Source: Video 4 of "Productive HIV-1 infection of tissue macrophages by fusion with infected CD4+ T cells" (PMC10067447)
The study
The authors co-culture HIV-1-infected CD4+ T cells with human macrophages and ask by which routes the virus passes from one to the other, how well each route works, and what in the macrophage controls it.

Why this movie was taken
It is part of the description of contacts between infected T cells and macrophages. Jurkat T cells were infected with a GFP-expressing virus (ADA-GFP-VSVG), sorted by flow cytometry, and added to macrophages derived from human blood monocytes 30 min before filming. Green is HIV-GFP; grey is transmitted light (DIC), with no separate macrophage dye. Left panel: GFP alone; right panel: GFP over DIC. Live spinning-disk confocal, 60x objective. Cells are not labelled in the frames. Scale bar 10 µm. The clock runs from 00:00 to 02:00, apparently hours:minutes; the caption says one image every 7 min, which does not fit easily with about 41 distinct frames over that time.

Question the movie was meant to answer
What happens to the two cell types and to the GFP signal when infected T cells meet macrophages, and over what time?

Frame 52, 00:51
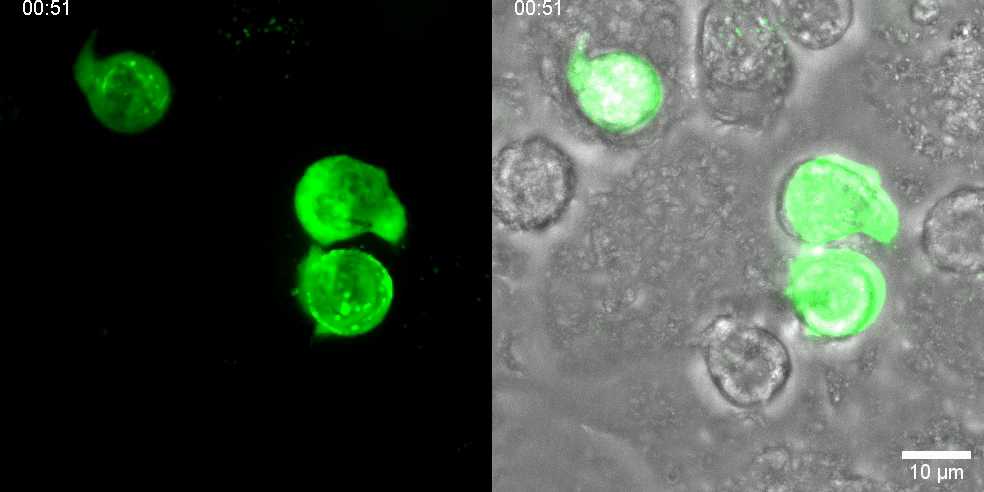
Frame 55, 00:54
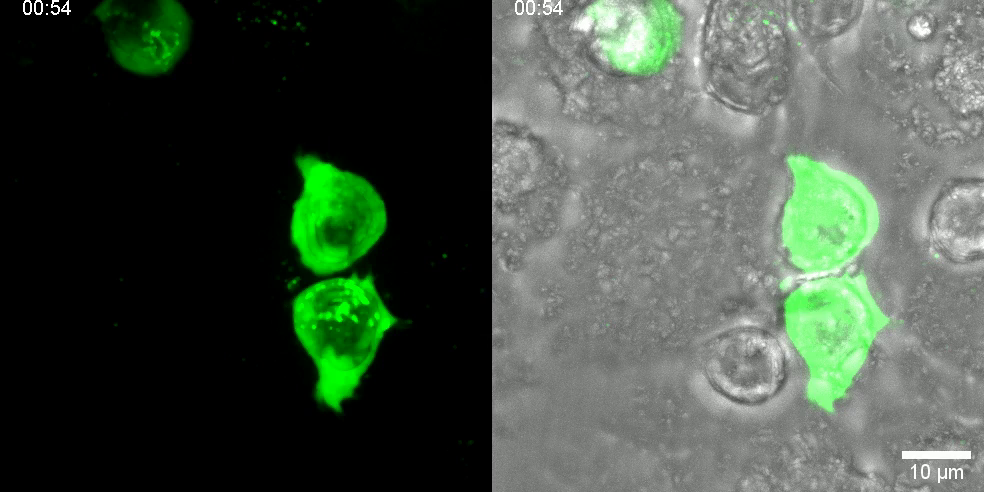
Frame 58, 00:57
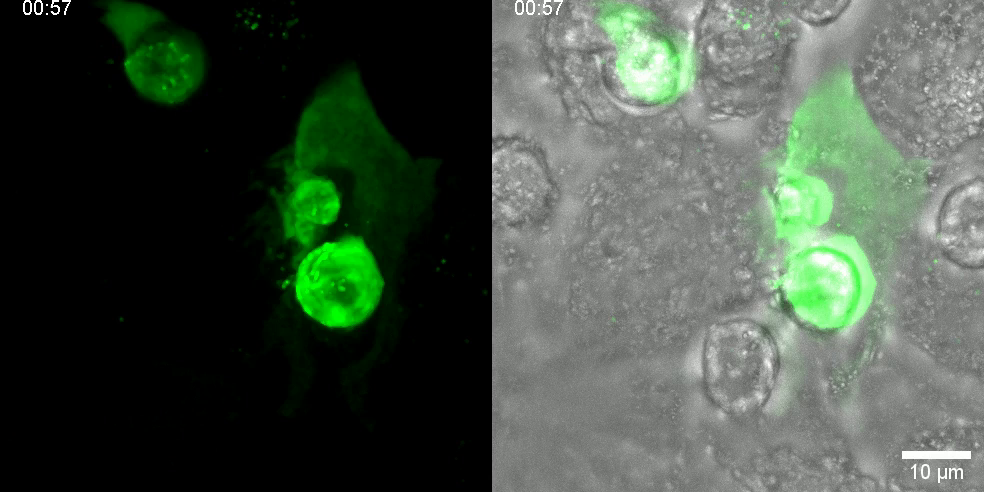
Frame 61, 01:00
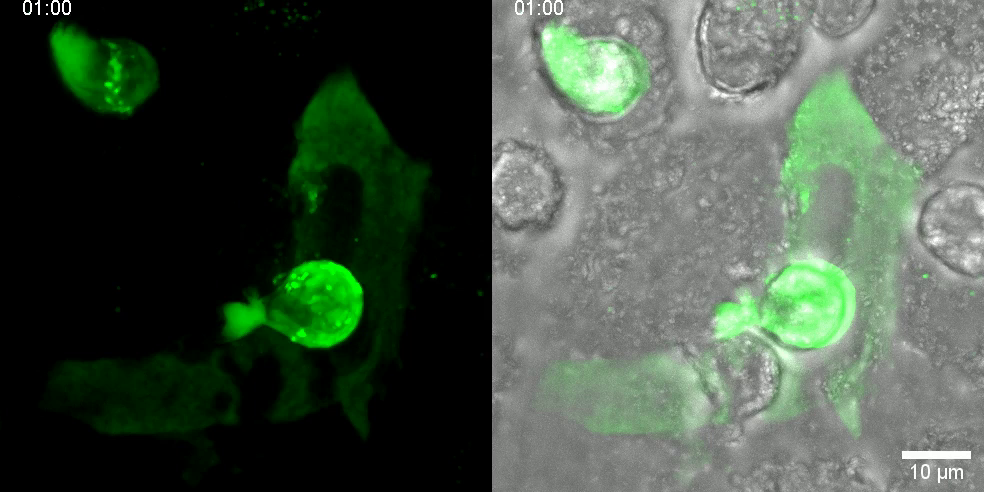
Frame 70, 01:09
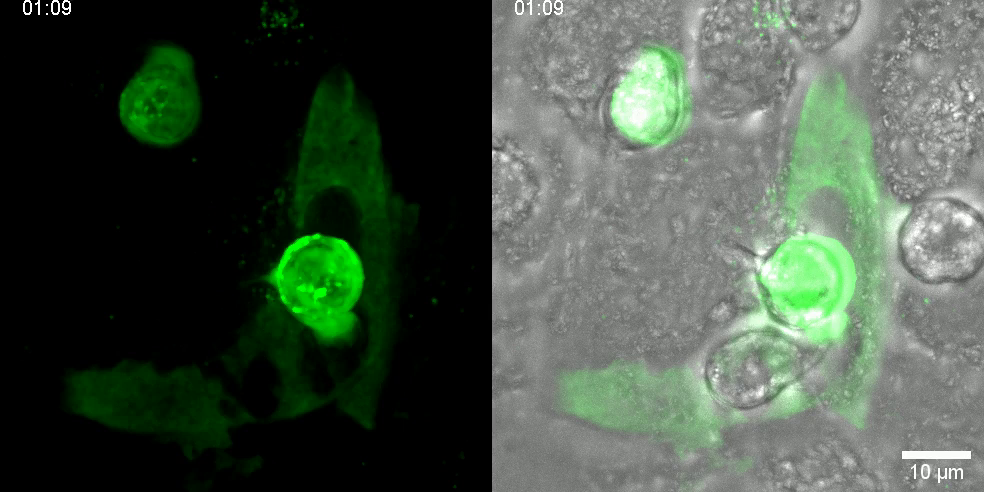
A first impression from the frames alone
A GFP-poor oval appears in the footprint of the vanished donor. At 00:57 and 01:00 an elongated GFP-poor zone lies almost where the donor body sat at 00:54, next to the shrinking bright remnant, and by 01:09 it is a sharper oval. The donor body, which must have contained a nucleus, is gone within two intervals. One possibility is that its nucleus was delivered here. Another is that the donor had been sitting over the recipient's own nucleus or a vacuole. The donor's presumed nuclear region looked less dark, but GFP above and below it could explain that.

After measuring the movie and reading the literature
Dark oval where the donor T cell vanished
In the one fusion filmed, a long-lasting dark oval is seen in the newly green macrophage exactly where the emptied T cell had sat; without a DNA stain the movie cannot tell whether it is the macrophage's own nucleus (my leading guess), the T cell's nucleus, or a gap.

What cannot be tested comes first: there is no DNA label, the macrophage is not green before fusion, and no second live fusion is available. So what the oval is remains untested, and everything below describes 1 event.

A green, infected T cell rests on an unlabelled macrophage; between two exposures most of its content passes into the macrophage. The first reader noticed a dark oval in the newly green cell, in the place of the vanished donor, and asked whether it was the donor's nucleus.

The oval is real. Only every third file frame is new. At frame 55 the donor covers the whole site. At 58 it has shrunk to a bright remnant with a narrow dark strip beside it. At 61 and 64 the remnant is gone apart from puncta, and 90% and 94% of the site is below half the level of nearby cytoplasm. The oval persists to the end, partly hidden by a second T cell, widening from about 5.8 to 9 µm.

Was it there at once? Only in part. Of the 70% of the site not covered at 58, 4% was below half of cytoplasm. The top edge is unchanged from 58 to 64, but the right edge moves out by 0.9-1.5 µm. Residual donor GFP over a hidden structure would do this; so would a nucleus arriving.

Does the place matter? Somewhat. The donor covered at least 94% of the site in 11 of 11 distinct frames from 25 to 55, and random placement matches its last footprint in 13.5% of trials. That is no proof of delivery.

I put the macrophage's own nucleus at about 50%: elongated outline, smooth in DIC at 61-64, and elongated or oval macrophage nuclei in the paper's stained cells. Against it, the DIC smoothness fails at 70-73. A delivered T-cell nucleus stays at about 25%, and a gap or vacuole at about 24%, since the core at times approaches zero.

Fig. 4A prints this event with the oval visible and unmarked; its step is 7 min where the movie clock gives 3. T nuclei inside fused macrophages are established in fixed cells by the source and by PMC12064042 and PMC9182568. What is left is a confirmed, unlabelled oval in one cell. Two-colour nuclear labelling during fusion would settle it.

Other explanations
(1) Donor nucleus delivered here, about 25% (raised after). For: most of the oval clears only between 58 and 61; the donor's GFP-poor patch at 55 (about y223, x335, a check, read by eye) lies inside the later oval; the match with the footprint would arise by chance in 13.5% of placements, so it is suggestive and not significant; T nuclei do end up in fused macrophages (Figs 1B, 2B,C; V1-V3); the oval later widens to about 9 µm, near the T nucleus in Fig. 1B. Against: narrow elongated shape at first; no dark body is caught leaving the donor; strip with final top border already beside the remnant at 58. (2) Gap, thin region or vacuole under the T cell, about 24%. For: core at ratio 0.01-0.11 in 91-106, near the zero of real gaps; other dark holes lie lower in the same cell; a T cell keeps abutting it; display black level is clipped to 0, so 'excluded' and 'absent' cannot be separated. Against: closed smooth outline lasting an hour of clock time. (3) Imaging artefact, about 1%: it persists across 17 measured exposures with unsaturated surroundings.

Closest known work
Nearest: PMC10067447 (source; passages and figures opened): same cell pair, T nuclei inside fused macrophages, fixed after 24 h; Fig. 4A prints this very oval. PMC12064042 (passages opened): T and myeloid nuclei told apart by DNA-FISH from 6 h, T nuclei stay transcriptionally active; fixed. PMC9182568 (passages opened): CellTracker-positive T nuclei counted in Gag+ macrophages at 6 and 24 h. PMC6867896 (passages opened): the same in dendritic cells and osteoclasts at 6 h. Left as new: only a description, in one event, of a GFP-poor oval at the donor's site within two exposures of collapse. Minute-scale nuclear position was not found in the passages read. PMC4690882 and PMC6950393 were search hits only, not opened.

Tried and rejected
My first version said the oval was already present with fixed borders in frame 58; a check did not support this (4% of the uncovered site below half of cytoplasm) and I withdrew it, keeping only the strip and the fixed top edge. DIC registration for drift failed: it locks on a fixed dark streak or on moving cells, so drift is not corrected. The first automatic oval search caught outside background and was replaced by seeded segmentation, which still leaks at 61 and probably on the left at 64; row profiles were used there. Pre-fusion DIC in frames 1, 4 and 16 (22-33% of the site free) shows T-cell halos and no readable outline. Donor nuclear GFP ratio is not interpretable: terraced rings suggest a z-projection (inference). The lower dark oval as a second nucleus: segmentation leaked in many frames, and its size (up to about 12 x 15 µm) and crossing strand favour a gap. Whether the reporter is free GFP or a Gag fusion was not established, so nuclear exclusion of GFP cannot be assumed. The chance test assumes random placement of the oval in the silhouette, with closed holes, and one event.

